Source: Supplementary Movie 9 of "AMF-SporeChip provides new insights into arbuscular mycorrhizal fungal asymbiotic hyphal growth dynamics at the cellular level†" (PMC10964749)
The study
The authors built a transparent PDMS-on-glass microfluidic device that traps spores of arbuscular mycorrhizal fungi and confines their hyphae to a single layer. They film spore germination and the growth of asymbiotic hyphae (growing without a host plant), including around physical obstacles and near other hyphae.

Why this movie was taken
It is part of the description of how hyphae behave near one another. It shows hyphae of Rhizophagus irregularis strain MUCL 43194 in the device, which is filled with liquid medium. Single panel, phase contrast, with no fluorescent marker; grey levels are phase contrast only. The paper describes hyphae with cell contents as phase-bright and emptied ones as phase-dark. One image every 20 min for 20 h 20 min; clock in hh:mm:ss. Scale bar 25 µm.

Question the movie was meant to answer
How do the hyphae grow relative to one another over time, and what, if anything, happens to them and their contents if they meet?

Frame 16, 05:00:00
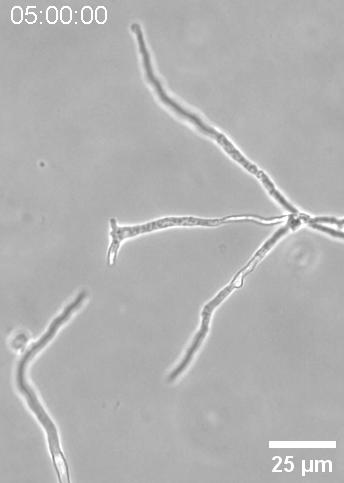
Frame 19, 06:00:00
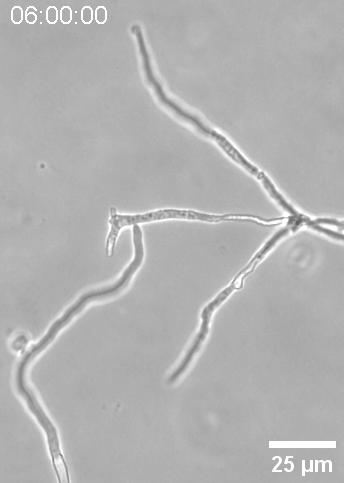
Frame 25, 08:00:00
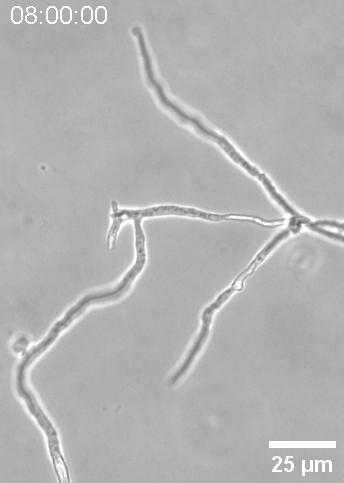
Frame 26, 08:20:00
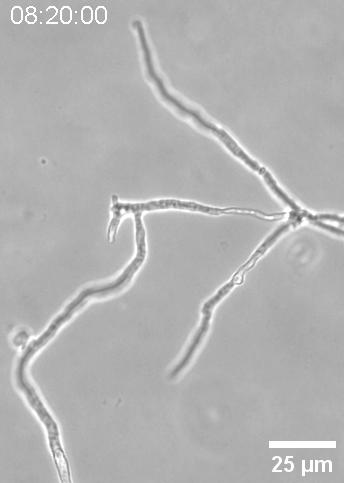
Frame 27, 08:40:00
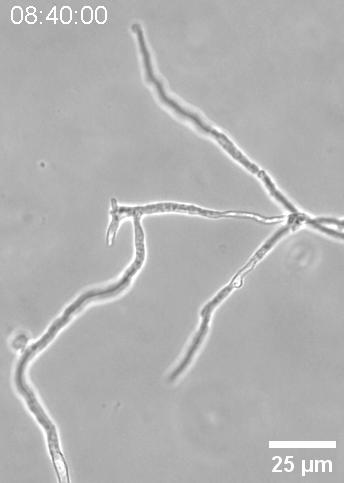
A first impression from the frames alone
An apex arrested for nearly eight hours restarts at the same tip about five hours after its neighbour was joined. Frames show the tip stationary from about 03:00, creeping from about 11:00, growing at about 0.2 µm/min from about 12:20 and stopping again by about 16:40. It continues from the old tip, with no side branch. Arrested hyphae in this fungal group can instead be retracted and septated, so a reversible long pause is notable. Inference: the apical secretion machinery can be held dormant and reassembled. The restart came after anastomosis of a sister branch at the same junction, so resupply or a pressure change through the joined network is possible. One event and a five-hour delay cannot show cause.

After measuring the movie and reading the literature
A stalled fungal tip starts growing again
A mycorrhizal fungus tip stood still for seven to nine hours and then grew on from the same point; two of four such restarts measured in this study's movies had no fusion seen beforehand, so the nearby fusion in this movie is not shown to be the cause.

Fungi of this group germinate without a host on limited reserves, so whether a stopped tip is finished or waiting matters. Here one branch waits. Its tip grows 28 µm in 2 h 40 min, stands still at 77.3 µm (SD 0.18 µm), creeps from about 10:00-10:40, grows at 0.19 µm/min from about 12:20-12:40, and stops again at about 16:20 after gaining 34 µm. Growth continues from the old apex. The observation is right, with small timing changes. It holds for 1 of 4 stopped tips in the field: the upper tip and the two horns of the middle branch stay put to within 0.7 µm.

What cannot be tested comes first. No network without fusion was filmed as a matched control, nothing was cut, and a continuous channel through the junction knot cannot be followed. Cause is therefore open.

Such restarts are known. The paper plots stop-and-go growth for another hypha of this strain, with pauses of about 3 and 4 h. I found four more restarts in two of five other movies. Two had no fusion seen before them: a single hypha of another strain after about 7 h (Movie 1), and Movie 7's leading hypha after its first pause. A fusion is thus not required in those two cases, as far as the field shows. Two others speak the other way: in Movie 7 a side branch and the leading hypha both restart at about 16:40-17:00, roughly six hours after a hypha reaches the parent just upstream. The delay resembles the six hours seen here. But they share one join, that fusion is unproven, the side tip had met debris, and the paper dates the leading restart to 16:00.

More speaks against fusion as the cause. Both horns on the fused branch itself stay stopped. Granule activity in the sister branches rises at about 04:20, before contact at 06:00. The lower branch shows no sharp change at contact. In favour, the middle branch's neck becomes much livelier after contact, though this has eased by the restart.

As the tip restarts, the lumen behind it clears within about an hour while the upper branch does not change. Advancing cytoplasm and a hypha settling into focus both fit.

Seen: a long pause, same-tip restart and second stop. Untested: dormant secretion machinery, resupply, pressure. What is new is one longer pause in a field whose later hours the paper does not describe (its Fig. 5e ends at 5 h). Verdict: a real but ordinary case of intermittent growth.

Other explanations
(1) Fusion nearby triggers or permits restart, by resupply or pressure: about 14%. For: contact at 06:00-06:20, fast growth at 12:20, about 6 h. In Movie 7 the side branch stops at 10:40 and restarts at about 16:40, and the leading hypha restarts at about 16:40-17:00, almost together with it, both about 6 h after a hypha reaches a parent hypha just upstream. The middle branch's neck becomes more active after contact (texture change about 2-3 to 7-10). Against: two restarts without a preceding fusion seen; in this movie 3 of 4 stopped tips, including both horns on the fused branch itself, never restart; Movie 7's hooked tip, on the same parent as the side branch, shows no growth after about 04:00 apart from drift of about 2 px (partial measure, one edge clipped). Granule activity in all three sister branches rises at about 04:20, 1 h 40 min before contact; no sharp change in the lower branch at contact; neck activity peaks at about 08:40-09:20 and is lower at restart. The Movie 7 side tip had met debris, its parent's fusion is not proven, and Fig. 5c puts the leading restart at 960 min (16:00), which weakens the synchrony. (2) A shared outside cue (temperature, medium) that restarts tips: about 3%; fits the near-synchrony in Movie 7, not the other tips. (3) Growth out of plane instead of arrest: about 3%; position and contrast are flat for hours, not excluded. For the lumen clearing, cytoplasm moving forward and the hypha settling into focus (distal halo separation 4.9-5.3 to 3.8 µm) both fit.

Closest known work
PMC10964749 (source, opened): same strain and 20 min interval; Fig. 5c plots pauses of about 3 and 4 h with restart of the same tip. Left as new: a longer pause (7-9 h), in a tip not visibly approaching a partner, in a field whose second half is not described. PMC12712441 (review, word-search passages opened): treats retraction, recovery and recolonisation of empty hyphae as open questions; no restart of an intact paused apex in those passages. PMC11808451 (AMSlide, word search only): no match for arrest, pause, resume, growth rate or stop. PMC12069525 (abstract in search results only): subapical cells feed tip growth in septate Trichoderma; no pause and restart.

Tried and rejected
Focus or drift as the source of the restart: rejected (upper tip and horns as controls). Hidden growth in z: unlikely, not excluded. A wave of contents reaching the lower branch at contact: not found; its texture activity falls at restart. The 'mid' trace before contact in a check was discarded because the path lay off the hypha; re-measured in a check. Lumen continuity through the junction: not resolvable, two hyphae overlap in a knot. Movie 7 leading-hypha track is unreliable after about 11:40 (jumps with threshold; flat only to within about 3 µm), so that second restart rests on direct viewing and differs from Fig. 5c by up to 1 h. Movie 13 not opened (movie limit reached); legend only.

